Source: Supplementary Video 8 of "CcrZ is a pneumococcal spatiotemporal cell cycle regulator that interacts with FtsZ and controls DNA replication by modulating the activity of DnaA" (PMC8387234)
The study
The authors study CcrZ, a protein of previously unknown function conserved in most Firmicutes, and ask how it relates to cell division and DNA replication. They use gene silencing, depletion and deletion, fluorescent fusions and measurements of DNA replication.

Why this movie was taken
To follow three components together in live, growing cells. The strain is a triple-labelled S. pneumoniae in a wild-type background, with no depletion. Red is CcrZ–mKate2; cyan is DnaN–sfTQOX, which reports the replication machinery; yellow is ParBp–sfmYFP, which marks the chromosomal origin of replication (oriC). The fluorescence is overlaid on phase contrast (grey; cells appear dark). Single panel. Red, cyan and yellow arrowheads, sometimes joined in a fan, were added by the authors to point to the signal of the same colour. Images were taken every 2 min 30 s; the printed clock (min:s) runs from 00:00 to 47:30. The file has more frames than time points, so images may be held or repeated. Scale bar 1.5 µm.

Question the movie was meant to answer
Where are CcrZ, the replication machinery and the origin relative to one another, and how do their positions change as cells grow and divide?

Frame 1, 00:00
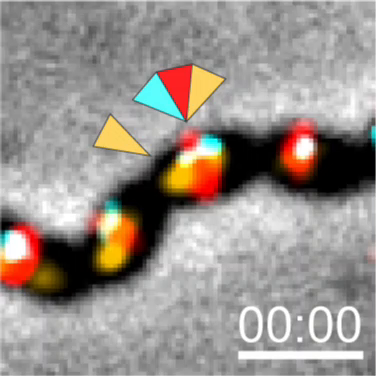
These are pneumococci growing as a chain of ovoid cells. Each normally divides across its middle, where FtsZ assembles a ring and new wall is made, while its circular chromosome is replicated from a single origin, oriC, and the copied origins move apart into the future daughters. ParBp binds near oriC and so reports the origin. DnaN, the sliding clamp that tethers polymerase to DNA, forms a focus where replication is under way. CcrZ's role is the open question: if it links division to replication, it should meet the origin and replisome at the division site, and the movie can show whether and when it does.

The central cell already has all three at its middle. CcrZ spans the cell's width with a patch near each side, as expected for a division ring seen edge-on. DnaN lies within that zone near one side, so the cell is probably replicating. ParBp has two maxima about 0.45 µm apart, the stronger in one cell half, where the authors mark a separate origin, and the weaker overlapping the far edge of the CcrZ zone, so the origin has probably been copied already. The neighbour to the right has all three compactly superimposed, whereas the leftmost cell has a weaker origin focus away from its CcrZ, so cells along the chain are probably at different cycle stages. Overlap at this resolution shows proximity, not binding.

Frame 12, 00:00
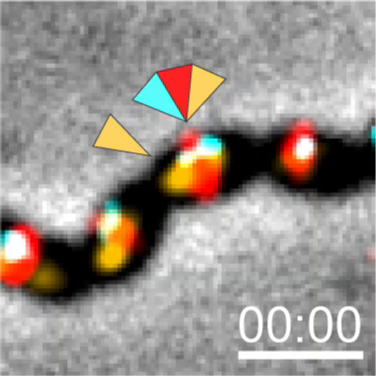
The cells have not visibly changed, because this is still the 00:00 time point held on screen. The unchanged arrangement therefore says nothing about how stably CcrZ, the replisome or the origin stays at midcell.

The cell just left of the central one shows much the same layout: CcrZ crosses its width, DnaN lies off to one side, and ParBp signal overlaps the CcrZ zone and extends into one cell half. These two neighbours may be sisters at a similar cycle stage, both starting to separate copied origins, though one time point cannot show which way an origin is moving. If the origins are separating, the outlying ParBp signal should move farther from midcell in later time points. Whether CcrZ and DnaN stay behind there or follow it is the next thing to watch.

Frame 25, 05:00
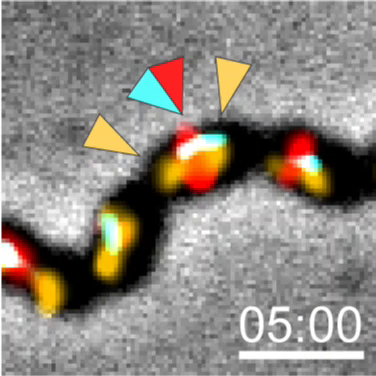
The central cell is now separating its copied origins to both sides of the division site, while CcrZ and the replisome stay near the middle. By 02:30 its second ParBp signal stands out on the far side of CcrZ, about 0.6 µm from the first, and at 05:00 the two still flank it, though one overlaps the CcrZ edge. The right-hand neighbour goes from one compact cluster to origins on both sides of CcrZ within 2.5 minutes, so it was probably only slightly behind.

This fits replication near midcell: the origins, copied first, move outward while polymerases keep copying the rest of the chromosome. Pneumococcus lacks ParA, the usual ParB partner. In other work its own ParB recruits the DNA-organising SMC complex at the origin, but losing either causes only mild defects, and the membrane-bound protein RocS contributes most to segregation (PMC11500499, PMC12014288). The movie cannot show which of these acts here.

DnaN shifts and stretches between time points, perhaps because sister replisomes move apart briefly or clamps remain on new DNA. CcrZ itself stays at midcell as the origins begin to leave, though whether it helps start replication remains untested.

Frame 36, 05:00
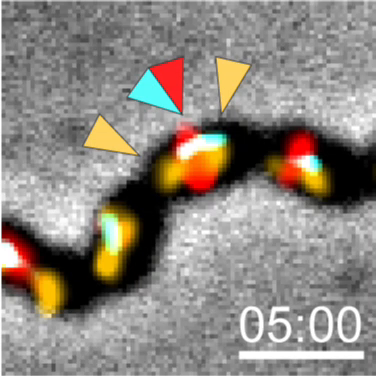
The cells have not advanced: this is still the 05:00 time point held on screen, so it adds nothing about how fast origins separate or how long the replisome stays near midcell.

The held view does show that separation is uneven. In the central cell, one origin sits clear of CcrZ, while ParBp signal on the other side still overlaps the CcrZ zone, and DnaN reaches from that zone toward the same origin. So CcrZ is not following one of the two origins, but the other has yet to come free of it. The cell to its left has ParBp signal at both ends of an elongated DnaN signal, which supports a similar stage. Its CcrZ is hard to make out, perhaps because there is less of it at midcell or because the stronger overlapping signals mask it.

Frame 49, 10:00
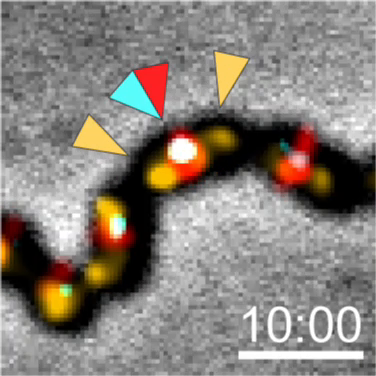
The central cell has now moved both origins clear of the division site, while the replisome stays there with CcrZ. ParBp lies on either side of the CcrZ zone at 07:30 and 10:00, settling my earlier doubt in favour of CcrZ not following the origins in this cell. DnaN, stretched at 05:00, is compact again within the zone, so any parting of sister replisomes was brief, and copying probably continues near midcell. Its left neighbour, whose CcrZ was hard to see, now shows it clearly between two origins, with DnaN alongside, so masking or low signal was likely.

The leftmost cell seems to be further along. Its strong CcrZ zone fades by 10:00, while DnaN and a weak CcrZ patch appear beside the previously outlying origin. The division machinery is probably shifting to a daughter's future midcell, where the origin was already waiting and a new round of replication may be starting. The other half lies mostly out of view, so this needs later confirmation.

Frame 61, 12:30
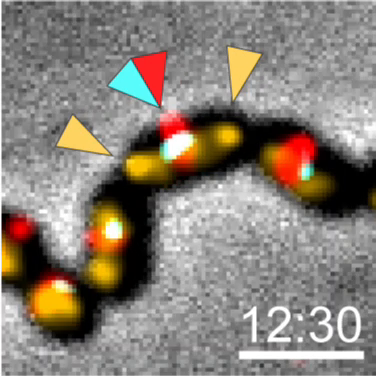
The central cell is carrying its two origins farther into the future daughters while CcrZ and the replisome stay at the division site. Within 2.5 minutes, its ParBp foci go from roughly 0.9 to 1.1 µm apart. The spacing also shrank slightly between 02:30 and 05:00, so a single step of this size may be DNA jiggling or a change of focus on top of steady separation, and it does not show what moves the origins. Fainter ParBp signal trails from both foci toward midcell, possibly the reporter on nearby DNA or blur from origin movement. DnaN remains compact within the CcrZ zone, slightly stretched along the cell axis, suggesting that replication continues there.

The right-hand neighbour keeps CcrZ between its origins, but DnaN now lies at the zone's edge, so replisome and CcrZ may not overlap exactly. CcrZ spills past the cell outline on one side, so small offsets may reflect image alignment.

In the leftmost cell, DnaN is stronger beside CcrZ and the origin, supporting a newly active replication site. Nearby CcrZ at the edge of view has brightened again, so the fading at 10:00 may not mean lasting departure from the old site; it could also mark the other daughter's new one.

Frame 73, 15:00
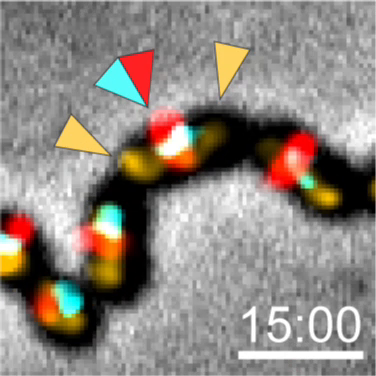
The central cell has paused in separating its origins: the ParBp foci are about 0.95 µm apart, no farther than before, with the right one much dimmer. Separation is therefore not an even outward march, although a dim, smeared focus makes the distance uncertain. CcrZ still spans midcell with DnaN in it, and DnaN now reaches slightly toward the dim origin.

The right-hand neighbour is separating its origins, from roughly 0.6 to 0.9 µm, around a CcrZ zone that stays put. DnaN extends from that zone toward one origin, and in the left neighbour DnaN also stretches off CcrZ toward an origin. Sister replisomes may be parting briefly, or clamps may linger on copied DNA.

At the chain's left end, DnaN strengthens beside CcrZ and the origin, and the cell at the edge of view now shows DnaN between its CcrZ and ParBp. This favours edge CcrZ marking the other daughter's new site, with both daughters probably replicating.

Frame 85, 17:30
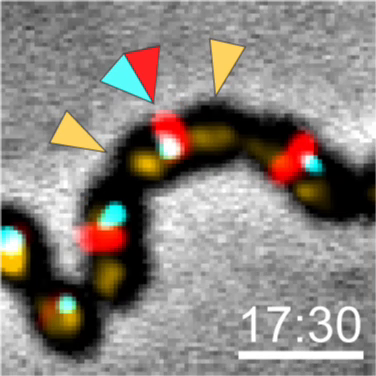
The chain's larger cells still hold CcrZ at the division site with origins on both sides, but the replisome and the origins keep shifting around it. In the central cell, DnaN is compact again at one end of the CcrZ zone, so its reach toward an origin at 15:00 was short-lived. The ParBp foci are now about 0.75–0.8 µm apart, closer than at 12:30, and one is stretched along the cell. Each origin probably jiggles around its place in a daughter half.

In the left neighbour, ParBp no longer overlaps CcrZ, and DnaN sits at the zone's margin beside one origin. The origins in these cells lie well apart from CcrZ, which stays put, arguing against a permanent three-part complex.

In the two probable daughters at the left end, CcrZ fades together while DnaN remains beside the origins. CcrZ may bind new sites only loosely at first, though local focus could contribute, so my reading of a settled new division site there was premature.

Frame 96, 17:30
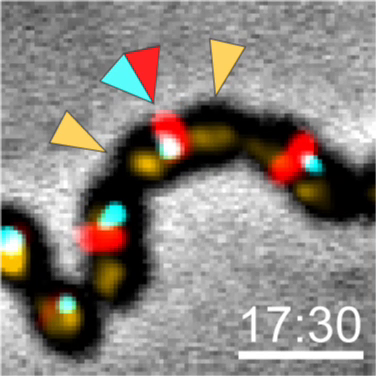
The cells have not advanced, because this is still the 17:30 time point held on screen. It adds nothing about how long CcrZ stays at midcell or how fast the origins move.

The held view does show how slight the replisome's displacement is in the left neighbour. DnaN's centre is only about 0.3 µm from that of CcrZ, and their edges still touch, with weak ParBp signal beside DnaN. The replisome is therefore at the margin of the division zone rather than away from it, and this cell is weak evidence against a three-part complex. The clearer evidence is the origins that lie well apart from CcrZ in the central cell.

In the right-hand neighbour, one origin's ParBp signal is faint and drawn out from the CcrZ zone toward the cell junction, probably because that origin was moving or out of focus during exposure.

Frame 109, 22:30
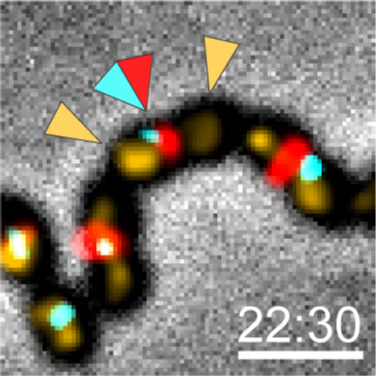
The central cell is starting to constrict: its waist, about 0.77 µm wide at 12:30–15:00, narrows to about 0.70 µm by 22:30, while its flanks stay wider. CcrZ shrinks from spanning the width to one compact patch at the same time, which could mean the division ring is starting to close, though one side may simply be out of focus. DnaN now sits at that patch's edge and dims, perhaps as replication nears its end or again because of focus.

The lower of the two young daughters at the chain's left end has probably just copied its origin. Its single ParBp mass broadens at 20:00 and by 22:30 resolves into two lobes about 0.4 µm apart with DnaN between them, which supports my earlier guess that a new round of replication had begun. CcrZ is not detectable there, but in its sister at the edge of view CcrZ is visible again, overlapping DnaN and ParBp, so the shared fading at 17:30 did not last in both. CcrZ at new sites may still be sparse or exchanging, or lie out of focus.

In the larger left neighbour, DnaN has returned inside the CcrZ zone, so its earlier offset was a brief excursion.

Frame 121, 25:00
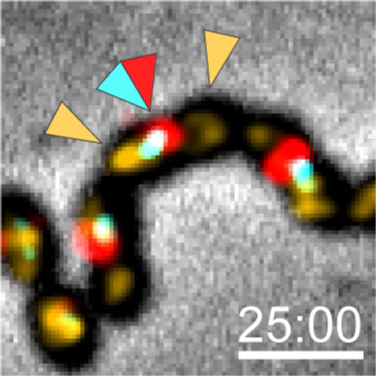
The central cell is still replicating at its division site while its waist continues to narrow slightly: DnaN is bright again and overlaps CcrZ, reaching toward the left origin, so my hint that replication was ending was premature. CcrZ is also broader than the compact patch at 22:30, so the patch's size, unlike the waist, is a poor guide to ring closure.

In the right neighbour, the origins are now about 1.0 µm apart, up from about 0.9 µm; in the left neighbour they are only about 0.75 µm apart, with one still touching the CcrZ zone. DnaN stays mobile around a steady CcrZ zone in both. It crosses to the other side of that zone in the left neighbour and overlaps its edge again in the right one.

The daughter at the edge of view now has two weak DnaN foci about 0.35 µm apart beside a lengthened ParBp signal, probably sister replisomes parting early in a round. CcrZ lies on both sides of this cell, hinting at a new ring. In the lower daughter, the two ParBp lobes have merged again, so duplication there is less certain, but a small CcrZ patch has appeared beside ParBp and weak DnaN.

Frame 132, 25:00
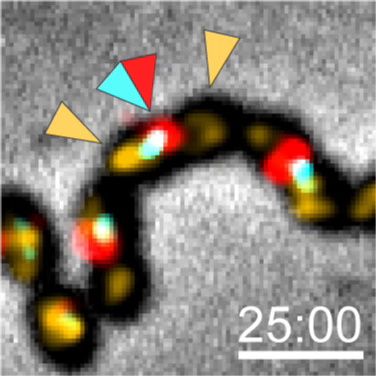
The cells have not advanced, because this is still the 25:00 time point held on screen. It adds nothing about how fast DnaN moves around the division site or whether the young daughters' weak CcrZ patches last.

The held view does show that the three larger cells share one layout: CcrZ lies between the two origins, with DnaN overlapping CcrZ but displaced toward one origin. The origins are about 1.0 µm apart in the central cell and right neighbour and about 0.75 µm apart in the left one, where one origin still touches CcrZ. All three are therefore probably at roughly similar stages, still copying the rest of the chromosome near midcell after moving their origins away. The single DnaN focus in each suggests sister replisomes too close to resolve, though a second, dimmer one could be out of focus.

In the daughter at the edge of view, CcrZ on the side nearer the chain is very faint, so my hint of a new ring there rests on weak evidence.

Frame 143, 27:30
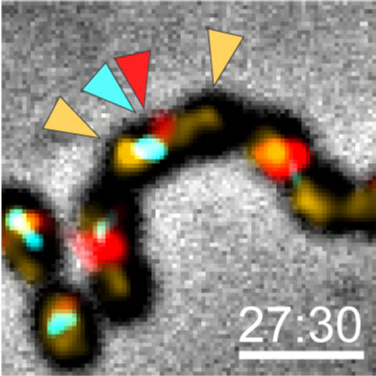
The two young daughters at the chain's left end are now clearly replicating. DnaN brightens strongly in both. In the lower daughter it forms a band with ParBp on either side, restoring the case for a copied origin that I doubted at 25:00, and its small CcrZ patch persists beside the upper ParBp signal. The edge daughter keeps two DnaN foci about 0.35 µm apart, probably sister replisomes, and its chain-side CcrZ is clearer, strengthening the hint of a new division site.

In the central cell, DnaN now lies about 0.35 µm off CcrZ toward the left origin, while CcrZ dims and shrinks to one side. Either the replisome can work without overlapping CcrZ, with part of the ring perhaps out of focus, or this DnaN is already at the left daughter's own site.

In both larger neighbours, DnaN fades while CcrZ stays strong, perhaps as replication nears its end; the central cell's recovery after 22:30 warrants caution. The right neighbour's inner origin swings back onto CcrZ, narrowing the origin spacing to about 0.7 µm, so origins remain mobile after separating.

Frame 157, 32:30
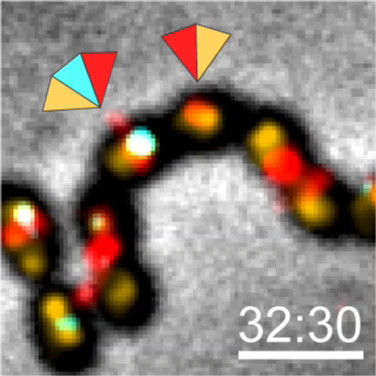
The central cell is handing its division machinery to the two future daughters: CcrZ leaves the old midcell and appears at the origins already waiting on either side. By 30:00 it is no longer detectable at the old site, and weak patches lie beside both origins. The waist is then still about 0.65 µm wide against 0.8 µm at the flanks, so CcrZ moves on well before the daughters look separate. By 32:30 CcrZ lies on both sides of the left daughter with DnaN and ParBp between, and overlaps ParBp in the right one. The right daughter has CcrZ and origin but no visible DnaN, so CcrZ probably can arrive before replication starts, though focus could hide a clamp.

In the left neighbour, DnaN at 30:00 forms two foci about 0.5 µm apart, one on the CcrZ zone and one beside the upper origin, and CcrZ reaches that origin by 32:30. The first may be the old round and the second a new one, or they may be sister replisomes. A CcrZ patch also lies at the flank of the lower half, though it could belong to the adjoining left-end cell.

The right neighbour seems to begin the same handover: its DnaN, bright at 30:00, disappears and a second CcrZ patch appears beside one origin while the old zone persists. The edge daughter's origins have separated to about 0.65 µm with CcrZ on both sides, strengthening the case for a new division site.

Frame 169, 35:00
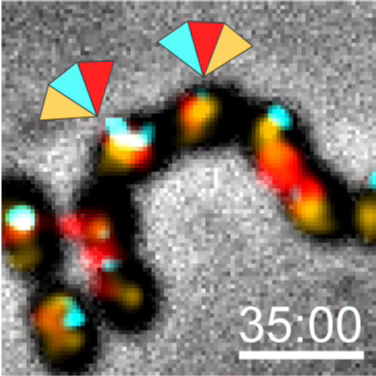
The chain is now passing CcrZ and the replisome from old division sites to new ones in all three larger cells. In the central cell's right daughter, where CcrZ and the origin were already together, weak DnaN now appears at their edge. This supports CcrZ arriving before replication starts, although DnaN could have been too dim or out of focus earlier. In the left daughter, DnaN spreads from one spot into a curved band about 0.6 µm wide across the CcrZ zone, probably sister replisomes moving slightly apart, while ParBp remains one mass.

In the left neighbour, the old CcrZ zone shrinks as CcrZ spreads across the cell at the upper origin, and CcrZ now reaches into the lower half between the old zone and the lower origin. DnaN remains near both the old zone and the upper origin, as at 30:00. In the right neighbour, bright DnaN appears beside the inner origin and a weak spot beside the outer one, while most CcrZ still lies between the two origins. The bright DnaN is not clearly on CcrZ, so the order of arrival may vary, or CcrZ there may be too sparse to see.

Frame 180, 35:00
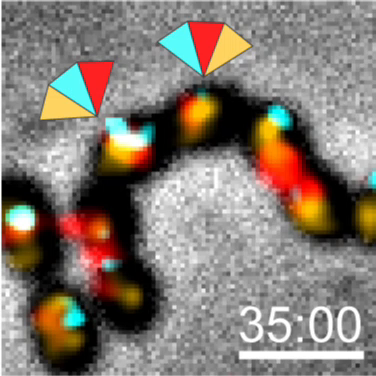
The cells have not advanced, because this is still the 35:00 time point held on screen. It adds nothing about how quickly CcrZ or the replisome settles at the new sites.

The held view does show that the left neighbour may have two places of replication. A weak DnaN spot remains beside the shrinking old CcrZ zone, and a fainter one overlaps the upper origin where CcrZ now spans the cell, much the pairing seen since 30:00. The first could be the old round finishing and the second a new one starting, though signals this dim cannot settle it.

In the right neighbour, CcrZ stretches about 1 µm along the cell and overlaps the edges of both ParBp signals, with the weak DnaN spot where it meets the outer origin. My remark that most of it still lies between the origins therefore understated its spread, which probably shows CcrZ partway through moving outward toward both daughters' sites.

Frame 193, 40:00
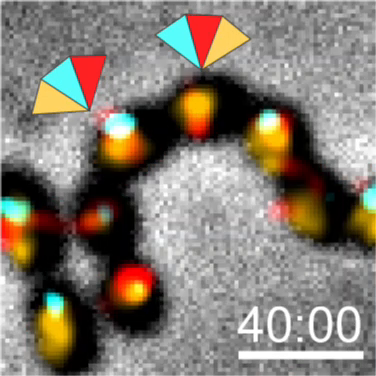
The left and right neighbours have now largely completed the handover that the central cell made earlier. In both, CcrZ still bridged the space between the origins at 37:30. By 40:00 the old zone is gone in the left neighbour and reduced to a weak bridge in the right one, and CcrZ lies at the origins instead. The final clearing in the left neighbour is therefore quick, probably within one 2.5-minute step, as expected if CcrZ follows the division machinery to new sites.

In the left neighbour, the DnaN spot beside the old zone is bright at 37:30 and disappears with it, fitting the end of the old round. The lower origin now has strong CcrZ but no clear DnaN, while the upper one has both weakly. At the right neighbour's inner origin the order looks reversed: DnaN was there from 35:00, and clear CcrZ beside it appears only now. Sparse or out-of-focus protein could explain either order.

The central cell's right daughter has a compact DnaN focus at 37:30, stronger than at 35:00, at the edge of its CcrZ and ParBp, but loses it by 40:00 while keeping both others. Its replisome was therefore short-lived or moved out of focus, so a lasting round of replication is not yet shown there.

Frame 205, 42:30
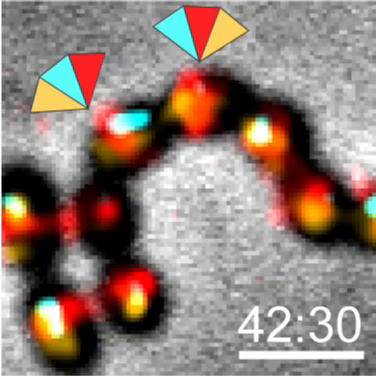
The central cell's right daughter now seems to have assembled CcrZ at its own new division site. CcrZ crosses its full width, and ParBp, a compact mass at 40:00, spreads to either side of that zone. This may be the start of origin duplication, but DnaN remains undetectable there, so I would not yet call it replicating. In the left daughter, CcrZ lies on opposite sides, DnaN lengthens to about 0.5 µm and ParBp broadens beneath it, fitting an active round with sister replisomes slightly apart.

The lower cell at the chain's left end gains clear CcrZ beside DnaN, with ParBp reaching beyond both. CcrZ signal rises across much of the chain, so focus or noise probably contributes alongside recruitment.

The left neighbour's two daughters now differ. The lower one gains dim DnaN on its origin, where CcrZ was already strong at 40:00, which favours CcrZ arriving first there. The upper one keeps CcrZ but shows neither ParBp nor the weak DnaN it had; since it should still have an origin, absence of a focus here means non-detection. Weak CcrZ still links the right neighbour's daughters, so clearing is slower there.

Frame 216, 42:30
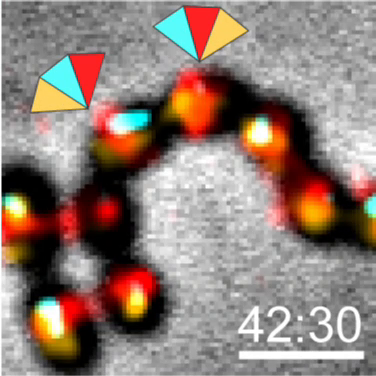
The cells have not advanced, because this is still the 42:30 time point held on screen. It adds nothing about how long CcrZ stays at the new sites or whether the origins there go on to separate.

The held view does show that the central cell's right daughter has most of its ParBp on one side of the CcrZ zone and only a faint signal on the other. My hint of origin duplication there is therefore weak, since one blurred or mobile origin could look the same.

The right neighbour's two daughters differ although they arose together. The inner one has CcrZ, DnaN and ParBp compactly overlapping, the layout its mother had at 00:00 before its origins separated, so it is probably early in a round. The outer one has CcrZ beside ParBp with almost no DnaN, so sisters may not start replication in step, though focus could hide a clamp.

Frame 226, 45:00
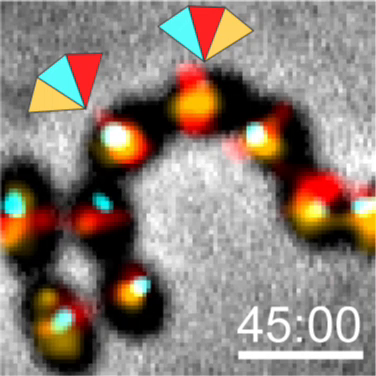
Both daughters of the left neighbour now carry the replisome at their new division sites. In the upper one, DnaN returns as a bright focus at the edge of a CcrZ zone crossing the cell, after weak signal there up to 40:00 and none at 42:30, with only a hint of ParBp. In the lower one, DnaN has gone from dim to clear beside ParBp, where strong CcrZ without clear DnaN was seen at 40:00. CcrZ probably arrives before replication there, although it is now weaker.

The central cell's right daughter has gathered ParBp into one mass between CcrZ patches at opposite sides, still without DnaN, so its earlier spread was not lasting origin separation. Its left sister pulls DnaN back into a compact focus, consistent with sister replisomes parting only briefly. The waist between them is down to about 0.55 µm.

The right neighbour's inner daughter now has CcrZ patches flanking its origin and replisome, while the bridge to its sister nearly clears. That sister now shows moderate DnaN on its origin, beside strong CcrZ. The lower left-end cell has ParBp on both sides of DnaN, about 0.5 µm apart, supporting origin duplication.

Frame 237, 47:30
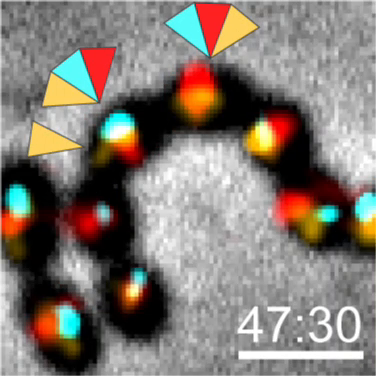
The central cell's left daughter is now probably separating newly copied origins, returning to the stage its mother showed at 00:00. A second, faint ParBp signal, marked by the authors, appears about 0.35 µm from the main one, toward the cell's outer half. DnaN stays strong, and CcrZ remains beside the main origin. CcrZ and an origin were together here from about 30:00, so this origin waited at the new site before a copy moved off.

Its right sister still has CcrZ and ParBp without DnaN I can discern, as since 40:00, although the authors' fan includes it. The right neighbour's outer daughter now has strong DnaN about 0.4 µm from CcrZ, brighter than at 45:00, so replication there is probably under way, later than in its inner sister.

The lower left-end cell loses its upper ParBp signal, so the 0.5 µm origin spacing did not persist.

Overall, CcrZ stays at division sites while origins depart, then relocates to waiting origins before the old waist has closed. That places CcrZ where it could link division to replication, but proximity in unperturbed cells cannot show that it does.

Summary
Pneumococci copy their chromosome from oriC and normally divide at midcell. At 00:00, the central cell has CcrZ spanning its middle, with DnaN, and so probably active replication, in that zone and two ParBp maxima about 0.45 µm apart around it. From 02:30, copied origins stand out on both sides. By 12:30 they are about 1.1 µm apart, while CcrZ and the replisome stay behind, as they still largely do at 25:00. The waist begins to narrow from about 17:30. At 30:00, CcrZ is undetectable at the old site, although the waist is still about 0.65 µm wide against 0.8 µm at the flanks, and by 32:30 CcrZ lies beside the origins waiting in both daughters. The waist keeps narrowing, to about 0.55 µm by 45:00. The left and right neighbours make this handover later, roughly 32:30 to 45:00. CcrZ therefore behaves like division machinery that moves to new sites before the old division is complete; in the authors' other movies it follows FtsZ and disperses when FtsZ is depleted. By 47:30, the left daughter has strong DnaN and a faint second ParBp signal, so the cycle is probably restarting about 47 minutes after its mother was at that stage.

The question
The movie answers this partly. CcrZ, replisome and origin start close together at midcell (00:00). The origins then leave, while CcrZ and DnaN mostly remain (12:30, 25:00). CcrZ later joins the origins at the daughters' new sites, with DnaN clear in the left one (30:00–35:00), and an origin probably separates again there (47:30). The sequence is clearest in the central cell and broadly repeated in its neighbours. DnaN often sits at the edge of the CcrZ zone, but CcrZ appears shifted by up to about 0.2 µm relative to the cell outline in some cells, so small offsets are not reliable. The order of arrival is unresolved, because dim or out-of-focus foci can be missed. Proximity does not show binding or that CcrZ controls replication.

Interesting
Sister cells seem to start replication out of step. The central cell's left daughter has strong DnaN from 32:30, while the right has CcrZ and ParBp but only a brief DnaN focus at 35:00–37:30. The left neighbour's lower daughter gains DnaN at 42:30, after its sister had shown weak signal from 30:00, and the right neighbour's outer daughter gains lasting DnaN only from 45:00, after its inner sister. Initiation may need more than co-localised CcrZ and origin. Confidence is moderate to low; z-stacks of many sister pairs with labelled new DNA would test it.

Separated origins do not march steadily outward. The central cell's spacing falls from about 1.1 to 0.75–0.8 µm between 12:30 and 17:30, then rises again. Origins may jiggle within loosely held chromosome domains. Confidence is moderate, since focus affects distance; faster three-dimensional tracking with and without RocS, the main known segregation factor (PMC11500499), and SMC or ParB would help.

CcrZ stretches along the right neighbour, about 1 µm at 35:00, before concentrating at the origins. It may travel with relocating division proteins; in other work, nascent FtsZ rings move out from the septum with MapZ, the origin goes ahead of them, and some wall-synthesis proteins stay until just before cells divide (PMC6386697). CcrZ's early departure from an open waist resembles the first group. Confidence in the stretch is good, in the mechanism low. Imaging CcrZ with FtsZ and MapZ, and in cells lacking MapZ, would test it.

